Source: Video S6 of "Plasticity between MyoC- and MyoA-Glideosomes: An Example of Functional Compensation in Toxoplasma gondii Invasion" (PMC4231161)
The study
The authors examine the myosin-based machinery (glideosome) beneath the surface of Toxoplasma gondii tachyzoites, which live inside vacuoles in host cells. They tag, delete or deplete its components, including the related proteins GAP45 and GAP80, and test growth, gliding, invasion and egress (exit from the host cell).

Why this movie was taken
It is one of a set of induced egress assays comparing strains with and without anhydrotetracycline (ATc). The label reads GAP45-iKO/GAP80-KO +ATc: the GAP80 gene is disrupted, and ATc switches off the inducible GAP45 copy. Egress is stimulated with the calcium ionophore A23187; when it was added relative to the first frame is not stated. Single greyscale panel, apparently transmitted light, no fluorescent marker described. The host cells are probably human foreskin fibroblasts, but the caption does not say. The printed clock (min:s) runs from 00:00 to 14:58. The caption says two frames per second, but the clock and about 450 distinct frames suggest one every 2 s. Scale bar 10 µm.

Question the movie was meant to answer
How do intracellular parasites of this strain, treated with ATc, behave over time after an egress stimulus?

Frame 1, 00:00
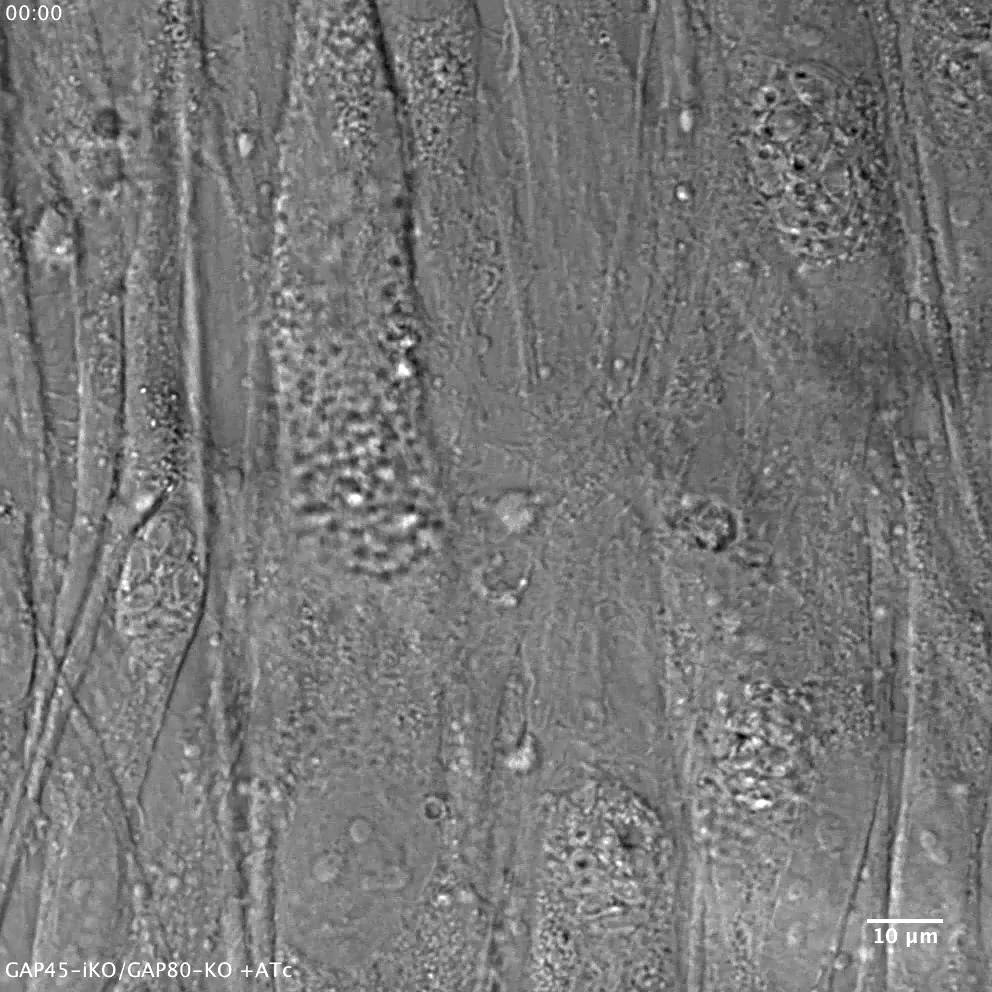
Toxoplasma tachyzoites divide inside parasitophorous vacuoles within host cells, and the experiment asks whether they can still leave without two anchors of their motor. In normal tachyzoites, GAP45 links the myosin A motor complex beneath the plasma membrane to the inner membrane complex. Myosin pulls on actin coupled to surface adhesins, driving the parasite forward. GAP80, a relative of GAP45, serves a myosin C complex near the basal end, and other work suggests the two systems can partly compensate for each other. A23187 raises calcium, which normally triggers microneme secretion, including a perforin that weakens the vacuole membrane, and switches on motility. Egress therefore needs both membrane rupture and movement, and losing the anchors should mainly impair movement.

At this moment the host layer is intact: elongated, fibroblast-like cells lie side by side. Several hold compact, rounded to oval clusters of tightly packed, outlined bodies, most clearly the one enlarged here, which are probably vacuoles full of parasites. The broad granular region in one long cell is harder to assign; it could be an out-of-focus vacuole or host granules. No parasites are clearly dispersing, so egress is not evident, although a single frame cannot show whether the ionophore has begun to act.

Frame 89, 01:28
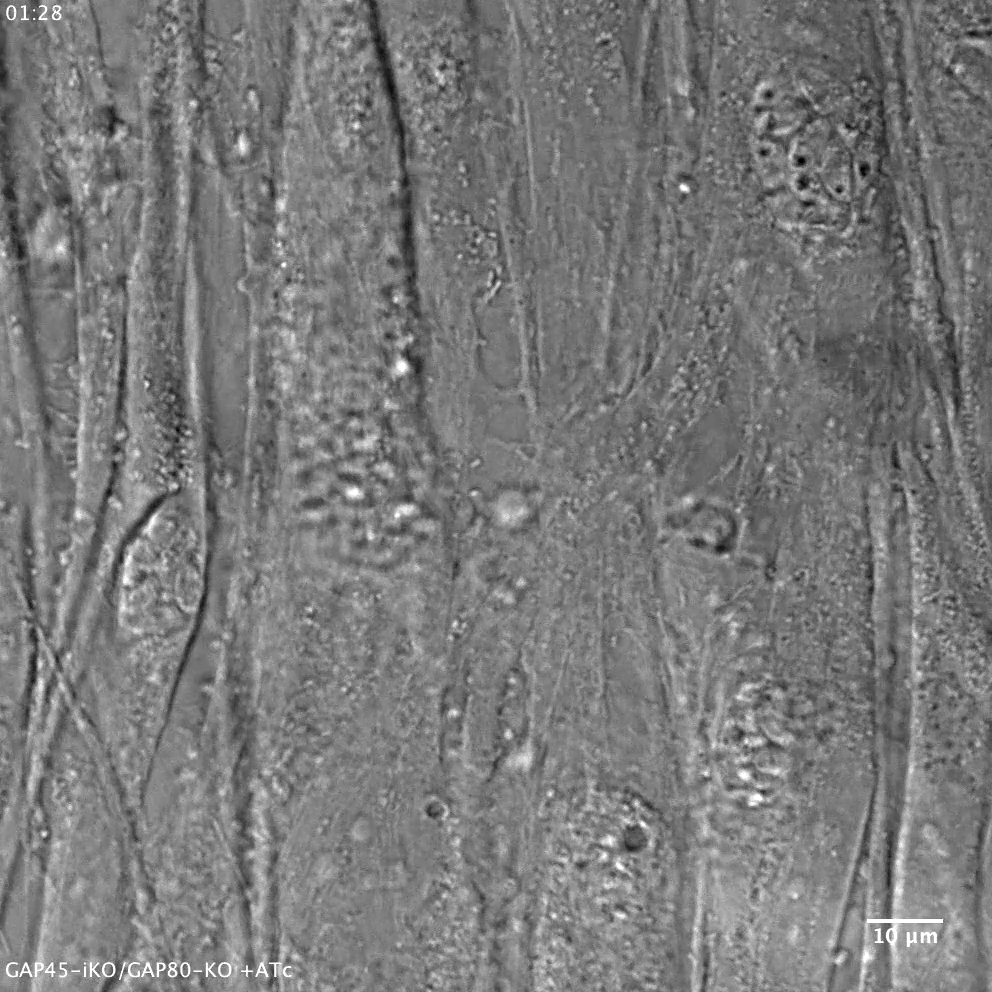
The parasites stay grouped within their host cells through the first minute and a half. Each large cluster keeps its position and rough outline, and no tachyzoite can be seen moving away into the neighbouring cytoplasm. In the cluster at the upper right, the bodies look more separated and some dark round spots stand out. That could reflect early loosening inside the vacuole, but the fine granules of the long neighbouring cell blur over the same period, so a gradual change of focal plane explains much of it. Membrane rupture therefore cannot be judged from this.

The host layer also shifts slightly: cell borders beside the left-hand vacuole become darker and better defined, perhaps a mild ionophore-driven contraction as well as focus.

In other strains, motile parasites usually leave within a few minutes of A23187. With the time of addition unknown, this lack of dispersal fits weakened motility but does not yet demonstrate it.

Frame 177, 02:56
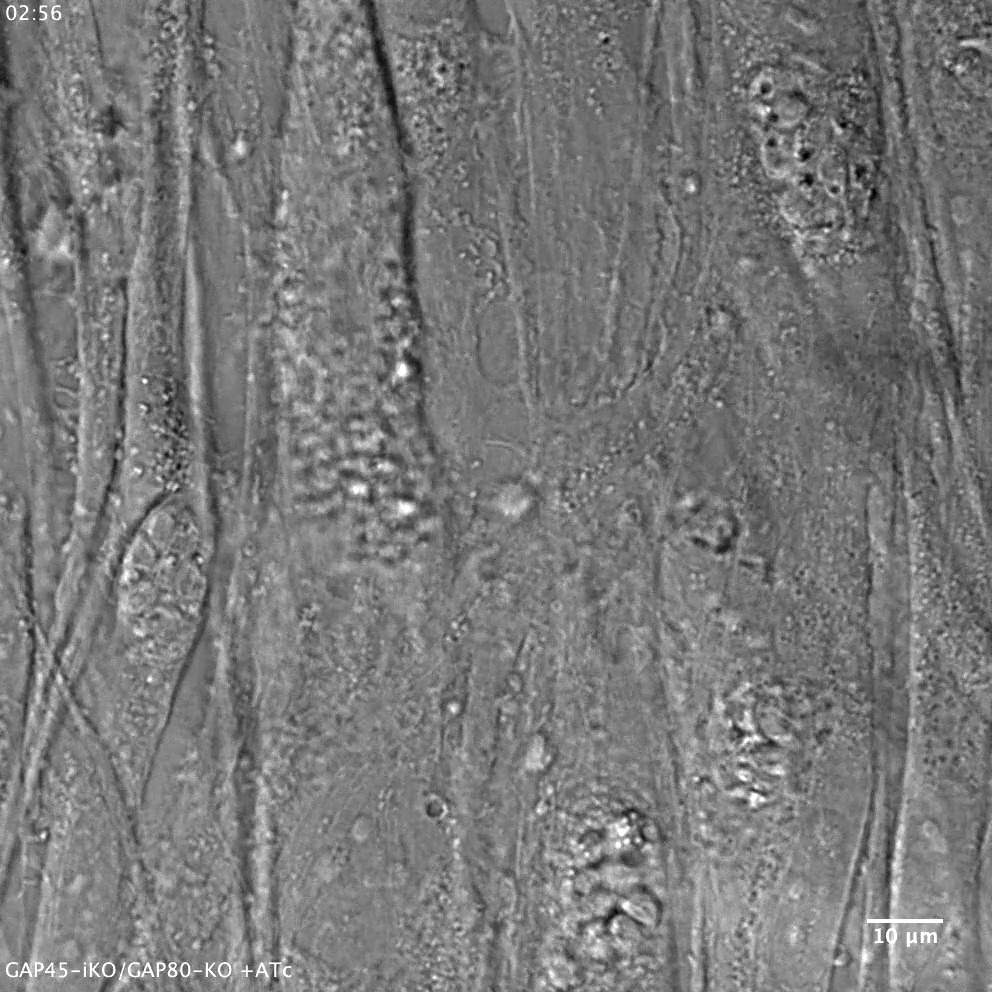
The parasites of the lower central vacuole are the first to change, and they stay together. From about 02:00 the fine granular texture there gives way to coarser bodies, and by 02:56 one tachyzoite stands out as a complete oval with a second half-emerged beside it. The dark round spot is still there, now fainter beneath a patch of bright granules. The focus of the whole scene recovers slightly just after 02:00, but host areas gain only a little contrast and then level off, while the contrast of this vacuole climbs by roughly half. Calcium-triggered secretion may have permeabilised the vacuole or its host cell, so that diluted surroundings set the parasites off more sharply; parasites tilting or the host cell thickening would look similar.

The upper-right group begins to gain contrast only from about 02:30. The left-hand group still looks much as it did at the start. The vacuoles are therefore answering the same stimulus one at a time, and none visibly sheds a tachyzoite. A response without dispersal is what weakened motor anchorage predicts: signalling and secretion could proceed while propulsion fails.

The central host cytoplasm turns more punctate towards 02:45, perhaps because calcium overload is fragmenting mitochondria, though focus may contribute.

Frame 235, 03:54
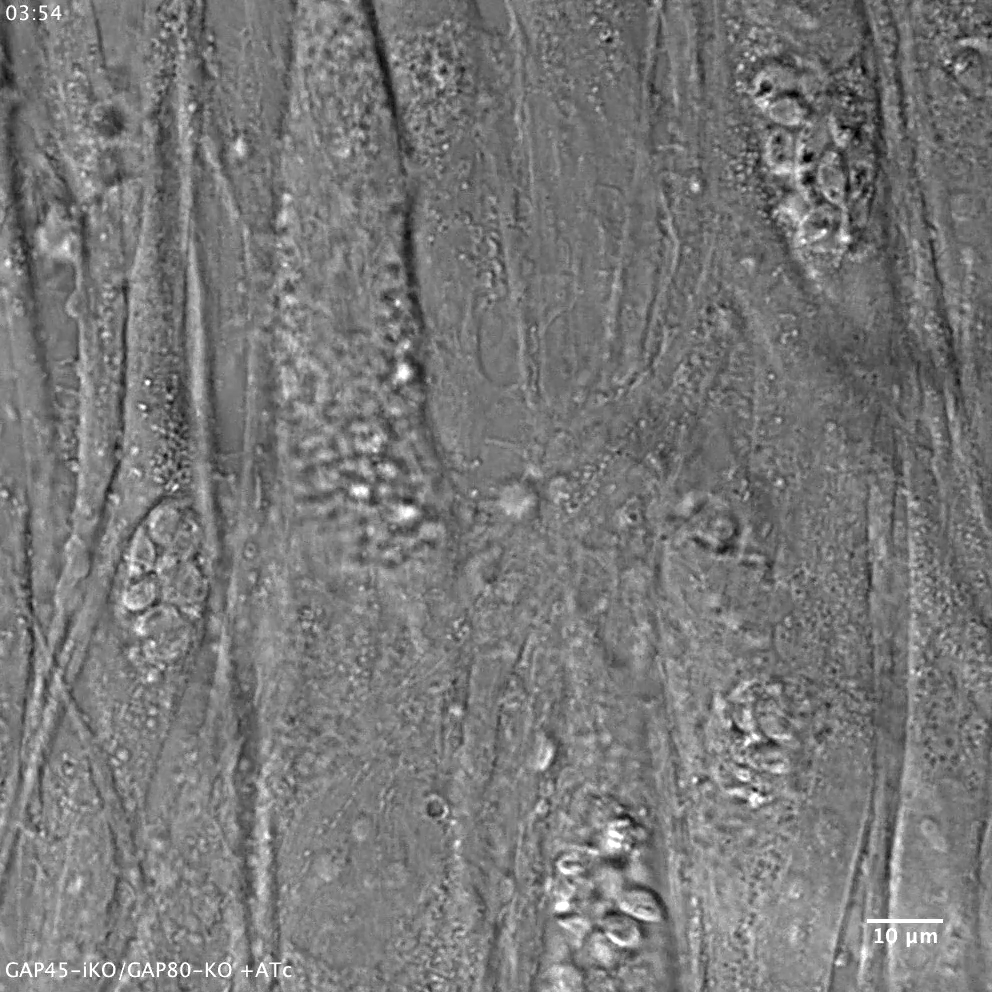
The tachyzoites become individually distinct in the lower central and upper-right vacuoles but do not leave them. Several oval bodies now stand out in the lower central group, and in the upper-right group the bodies near its lower end become clearer. The left-hand group is only starting: two or three outlines appear, and the dark host-cell edge that bounded its inner side begins to fade. Host regions and the granular zone of the long cell barely change over the same minute, so a general focus shift is an unlikely cause, although local tilting or thickening remains possible. The lower-right cluster still does not respond. Vacuoles sharing one dish and one stimulus therefore switch minutes apart, which suggests that each crosses its own threshold, perhaps when perforin has permeabilised its membrane; no rupture is visible.

Many bodies look plump rather than like slender crescents. In other work, many tachyzoites lacking GAP45 become spherical [PMC3954763], perhaps because the plasma membrane is no longer held to the inner membrane complex, but viewing angle could give the same shape. Shifting apart without directed travel fits intact calcium signalling with poor propulsion.

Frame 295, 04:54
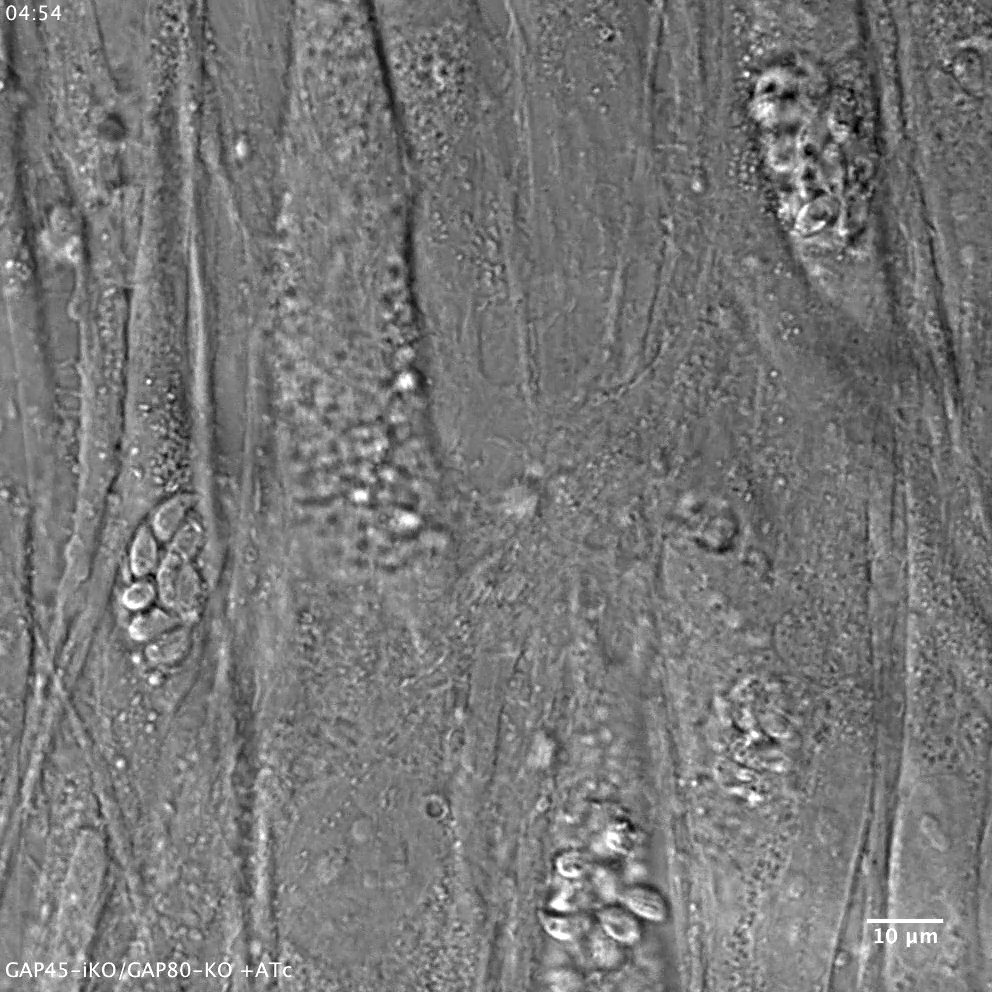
The left-hand vacuole now responds, about two minutes after the lower central one, and its tachyzoites stand out as separate cells without dispersing. The dark host-cell edge that ran smoothly along the inner side of the group is nearly gone by about 04:24, and the outline then follows individual parasites. The largest body also broadens over this time to roughly 6 by 9 µm, much bigger than its neighbours; it may be swelling, dividing or two overlapping parasites. Loss of the host edge just as the parasites sharpen suggests that the host cell and vacuole become leaky or slacken together, as perforin secretion would allow, but neither membrane can be followed.

The host cell around the upper-right group changes differently: its side draws into a dark oblique margin that tapers below the parasites, probably contraction or rounding. That could press the parasites together and raise their contrast. In the lower central vacuole, parasites turn slightly against one another; the lower-right group still changes little. Small movements without sustained travel fit a motor that cannot transmit enough force for egress, although delayed activation remains possible.

Several parasites in the left and lower central groups taper at their ends, so the plumpness noted earlier was partly viewing angle and is weak evidence for GAP45-dependent rounding.

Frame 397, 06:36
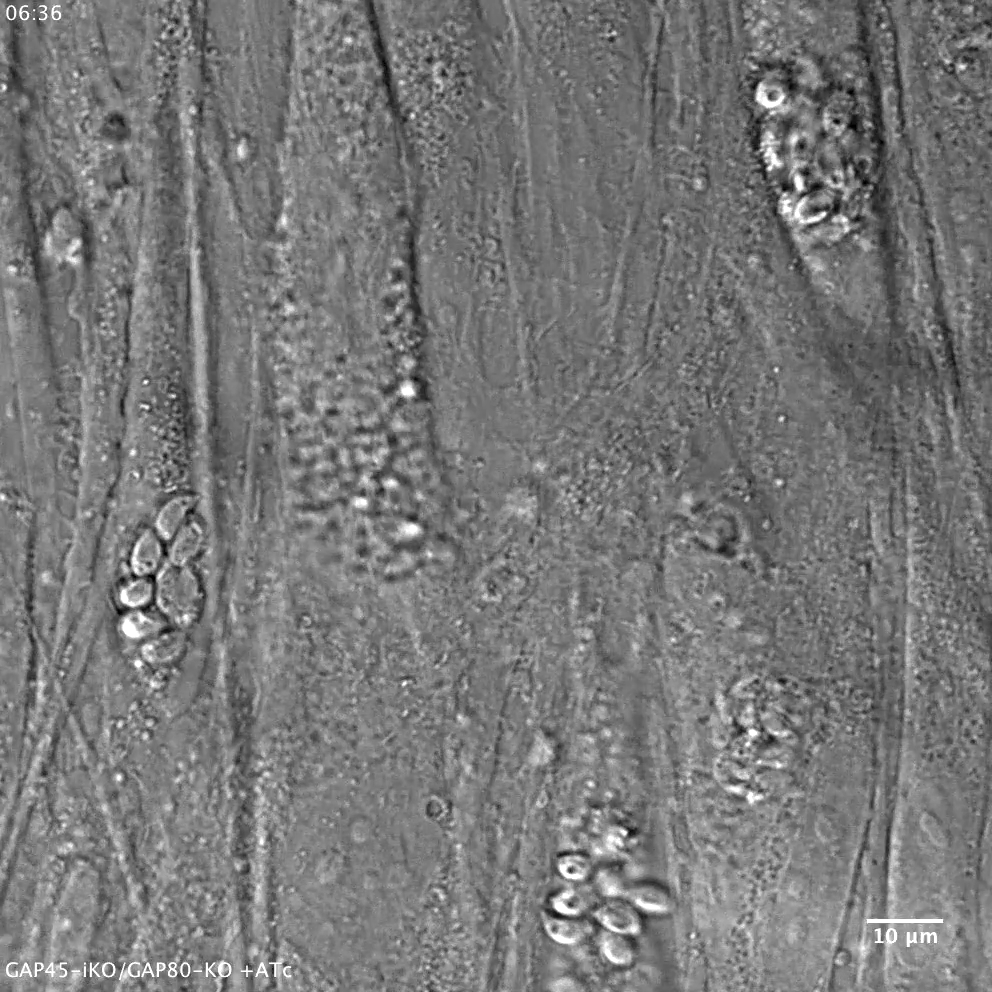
The tachyzoites remain trapped as groups, and those in the left-hand vacuole separate further in appearance. The lower-left parasites brighten steadily and their dividing lines sharpen until about 06:00, after which the change levels off. The largest body keeps its size, so general swelling is not evident; local rising or tilting, or dilution of the medium around the parasites, would brighten them in the same way.

In the lower central vacuole, the parasites shift by no more than about a body width, more of them become distinct, and the contrast gain also levels off by about 06:00. In the upper-right group, a round body with a dark centre gradually becomes clear at the edge by about 06:02, still within the cluster. The lower-right group changes only slightly. The optical response of three vacuoles is thus largely complete, yet none has released a parasite.

In other work, gliding tachyzoites move at roughly a micrometre per second or more, so productive motility would carry one out of these groups within tens of seconds. Continued confinement strengthens the case for failed propulsion, though unruptured vacuole membranes could also hold them.

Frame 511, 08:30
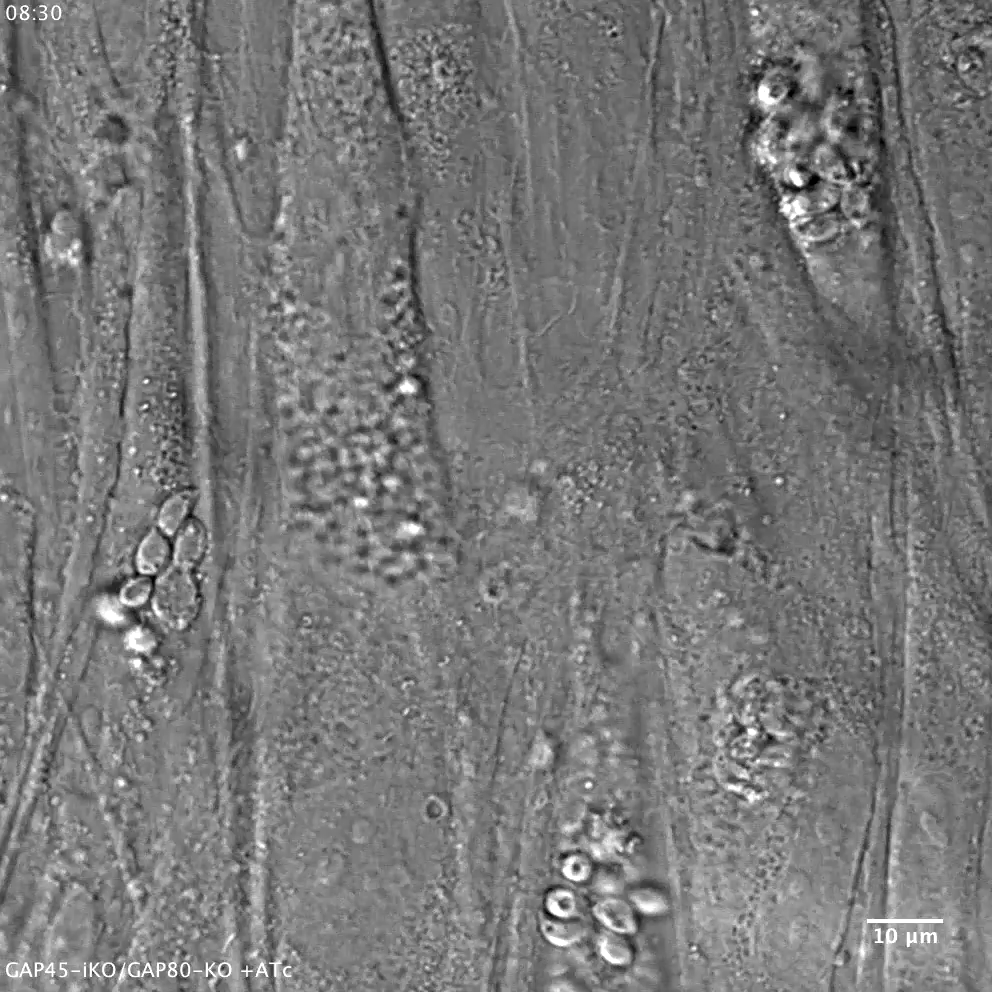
The left-hand vacuole loosens at its lower end, but its parasites still do not escape. One tachyzoite starts to slide outward within a few seconds of 06:36 and covers roughly 3 µm by about 07:50, brightening and blurring as if tilting or rising out of the focal plane, then slows almost to a stop beside the group. A gap opens behind it. Its lower neighbour becomes more compact and bright, probably by turning end-on or rounding, while the upper parasites largely hold their places.

This displacement averages about 0.04 µm per second. Extracellular tachyzoites without GAP45 have been reported to glide at about 0.5 µm per second, and those without myosin A at 0.2 [PMC3954763], so even an impaired motor would normally do better. Relaxation of packing or host contraction therefore seems more likely than productive propulsion, though weak residual motor activity is possible. The outward shift past the earlier edge suggests that the vacuole membrane has stretched or ruptured there, which slightly weakens the idea that an intact membrane alone holds the parasites.

In the lower central vacuole, one peripheral parasite defocuses without leaving. The upper-right group again rearranges in place, and the lower-right one changes little.

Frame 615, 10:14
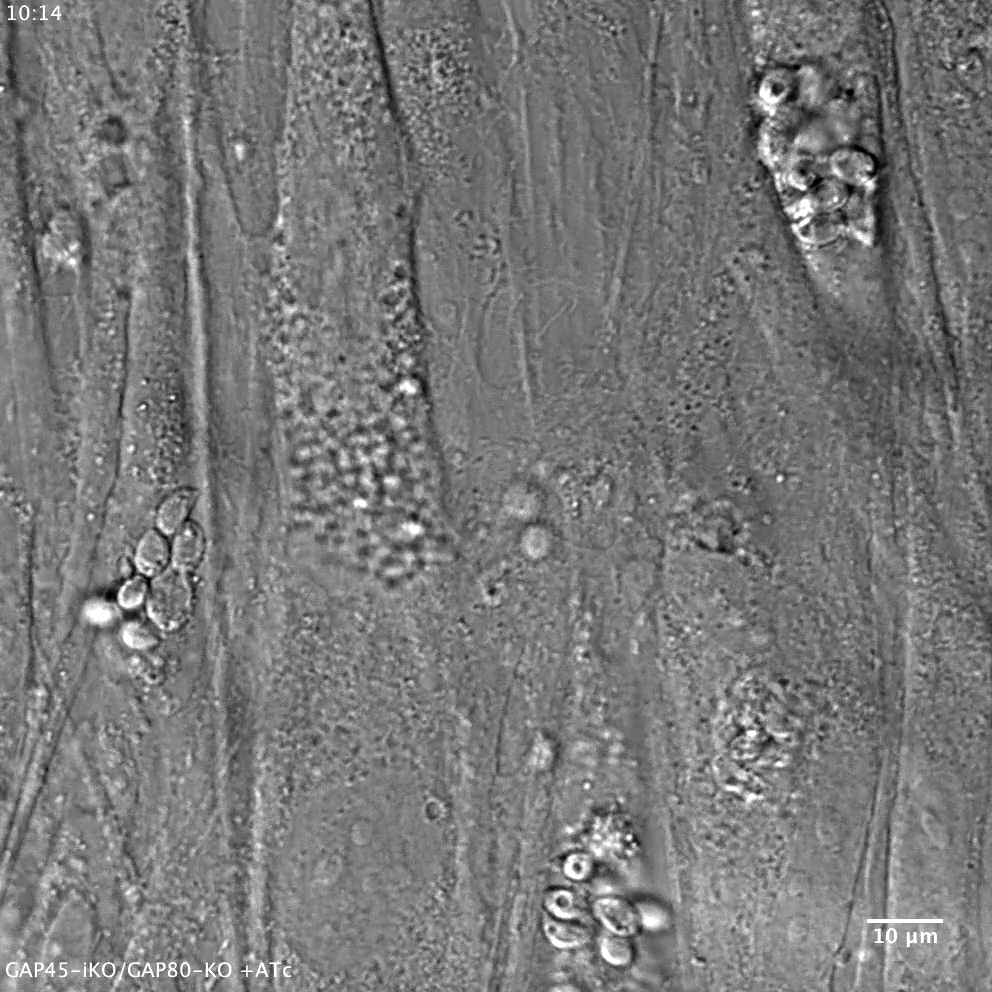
The upper-right parasites rearrange but remain caged. Between about 08:40 and 09:28, one oval tachyzoite slides roughly 3 µm toward the host cell's edge and then stays there, while a neighbour below it becomes a bright, pointed outline. At about 0.07 µm per second, a move that stalls at the cell margin could be residual motor activity, or release of strain as a stretched vacuole or contracting host cell gives way. Tilting could exaggerate it, but sustained gliding is not seen.

The displaced parasite beside the left-hand vacuole moves only another micrometre or two in 104 s. In the lower central vacuole, the defocused peripheral parasite also begins to slip, by 1-2 µm, while the others hold still. Slow slippage in three separate groups supports gradual loosening and weakens the idea that intact vacuoles are the main restraint. The lower-right group barely changes.

In the central host cytoplasm, a smooth round body starts as a spot under 2 µm wide near 08:30 and grows steadily to nearly 4 µm by 10:14, and dark puncta gradually sharpen nearby. Calcium stress is probably causing host blebbing or vacuole formation and organelle fragmentation, although focus may contribute.

